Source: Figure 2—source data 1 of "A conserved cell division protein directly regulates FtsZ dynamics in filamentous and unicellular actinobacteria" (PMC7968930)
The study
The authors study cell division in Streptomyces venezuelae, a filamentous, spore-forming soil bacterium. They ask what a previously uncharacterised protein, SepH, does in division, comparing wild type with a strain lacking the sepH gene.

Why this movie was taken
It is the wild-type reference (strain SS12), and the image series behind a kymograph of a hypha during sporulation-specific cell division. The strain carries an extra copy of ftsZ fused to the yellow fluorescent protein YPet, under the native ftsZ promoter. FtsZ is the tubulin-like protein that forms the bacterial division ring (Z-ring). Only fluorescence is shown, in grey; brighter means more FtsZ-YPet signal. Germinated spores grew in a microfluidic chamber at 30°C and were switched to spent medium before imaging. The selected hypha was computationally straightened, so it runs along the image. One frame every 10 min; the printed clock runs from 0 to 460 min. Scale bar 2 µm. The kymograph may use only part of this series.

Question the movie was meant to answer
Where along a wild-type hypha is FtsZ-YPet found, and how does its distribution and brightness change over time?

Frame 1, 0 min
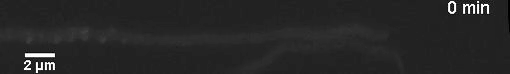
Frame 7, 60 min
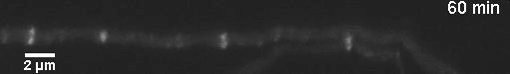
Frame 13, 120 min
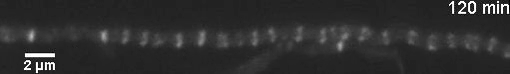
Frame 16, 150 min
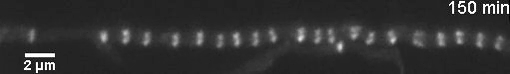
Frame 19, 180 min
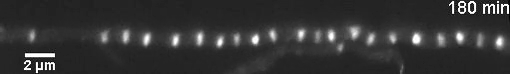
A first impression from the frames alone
Sporulating compartment seems to lengthen along its body while the ladder assembles, and the compartment behind does not. Seen: relative to the fixed first ring, forming rings shift tipward roughly in proportion to their distance. By rough reading of the frames, a structure about 8 µm ahead at 70 min lies about 10 µm ahead by 130 min, and one about 10.5 µm ahead ends near 13 µm. Both give roughly a quarter more length. The two cross-wall rings keep almost the same separation, so magnification error is unlikely. The drift stops as rings tighten near 140-150 min. Established: Streptomyces hyphae extend mainly at tips, and tip growth alone cannot separate structures far behind the tip. Inference: late lateral-wall extension or turgor-driven stretching of this compartment, ended or locked when rings mature; alternatively, early rings travel along the membrane. An out-of-plane hypha settling flat or per-frame straightening could mimic it, but a quarter change needs a steep tilt that should blur one end. Notes recorded the drift only as 'lengthening or straightening'.

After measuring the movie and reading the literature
Division rings spread apart along spore-forming filament
In both wild-type Streptomyces filaments measured, the division rings forming before sporulation spread apart by about a quarter, roughly in proportion to their distance from the filament's base, which suggests (but does not prove) that the filament lengthens along its body and not only at its tip.

What cannot be tested comes first: no wall marker was imaged, so these movies show FtsZ rings moving apart, not wall growing.

Streptomyces hyphae are taken to grow at the tip. Before sporulating, a hypha stops extending and a ladder of FtsZ rings forms. The first reader noticed forming rings moving away from the basal ring in proportion to distance.

The observation holds. One structure moves from 7.8 to 10.1 µm from the first ring between 50 and 130 min; from 90 to 150 min, 4 of 4 rings at different distances move out by 13-14 %. A test without ring identities gives a total of 25-29 %, beating shuffled profiles in 6 of 6 steps from 60 to 120 min, then zero in 11 of 11 later intervals. The compartment behind stays at 4.8 µm and the hypha is straight throughout. Against this, a fit that also allows a shift finds the basal ring as the fixed point in only some steps, and prefers pure shift in two.

It repeats in the unstraightened Video 1, so 2 of 2 wild-type hyphae measured show it: rings spread by 27 % and stop, while reference rings stay put. There the tip advanced about 11 px per 10 min before, about 22 px during most of the spreading, and almost stopped as spreading ended. By my estimate, body stretch could supply about 60 % of that advance. But single steps disagree: one has 22 px of tip advance with no zoom, an earlier one has zoom without faster tip advance, and windows along the hypha are not perfectly linear. The sepH mutant hypha gave only a weak 10 % and is not counted.

The best reading is late extension distributed along the body. Ring migration over a fixed wall is the serious rival and is not excluded. Synthesis and turgor stretch cannot be told apart. One correction to the first reader: in Video 1 the spreading belongs to the final extension and ends with it.

The paper plots slanting early tracks in its supplementary kymographs, but the passages read do not mention them. Donczew et al. showed that FtsZ rises about 42 min before growth stops, measuring whole-hypha length; what is left as new is the position along the hypha. I found no such report in open papers. A pulse of fluorescent D-amino acid with washout would decide.

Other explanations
1. FtsZ rings migrate tipward over a fixed wall (about 22 %). For: only FtsZ is marked, early rings are dynamic, motion stops as they mature, and tip and zoom disagree in single steps. Against: near-proportional displacement over tens of µm; over the whole episode tip advance is faster while rings spread and both nearly stop together.
2. Ring mismatch or chance matching (about 6 %). For: intermittent faint rings at 10 min sampling; free fits inconsistent in some steps. Against: shuffle test and zero zoom by the same measure later; bright landmark rings followed.
3. Straightening line, magnification or drift (about 3 %). Against: rear spacing constant, repeat in unstraightened Video 1, 6 of 7 reference rings fixed within 0.9 px and the seventh, overlapped by the growing hypha, within 1.8 px (image y only).
4. Tilted hypha settling flat (about 2 %). Needs about 6 µm of height in the main movie and about 30 µm in Video 1 by geometry, with rings in focus.
5. Whole hypha pushed from behind (about 2 %). Against: first ring fixed. The pure-shift fits at 60 and 110 min are the only support.

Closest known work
Nearest opened: PMC4852455 (Donczew 2016, passages read). Same: S. venezuelae ftsZ-ypet time-lapse; FtsZ-YPet rises 42 ± 7 min before growth stops and rings are clear at growth cessation, so extension during early FtsZ assembly is known. It also reports a constant extension rate, slightly lower near cessation, unlike the faster late advance in the one hypha I measured. New here: where along the hypha the rings separate, and by how much.
PMC8410768 (Szafran 2021, passages read): kymographs and ring distances 60 min after growth cessation; rapid sporogenic elongation stated, not located.
PMC11481543 (CglA): only the abstract was returned; wall-synthesis zones.
PMC4416010 (spore wall synthesizing complex; abstract) and PMC8748795 (SepX; abstract): not opened.

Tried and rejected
In-plane unbending; magnification or drift; straightening artefact; tilt (geometry). The ring drifting backwards from x = 375 to 340 px belongs to a neighbouring hypha and was masked. Source data 2: early correlations only 0.39-0.57, one step at zoom 0.980, automatic tip detection failed after 100 min, so not counted as a repeat. Upper sporulating hypha of Video 1 viewed, not quantified. Literature searches for non-tip growth found no such report; older and closed papers were out of reach.

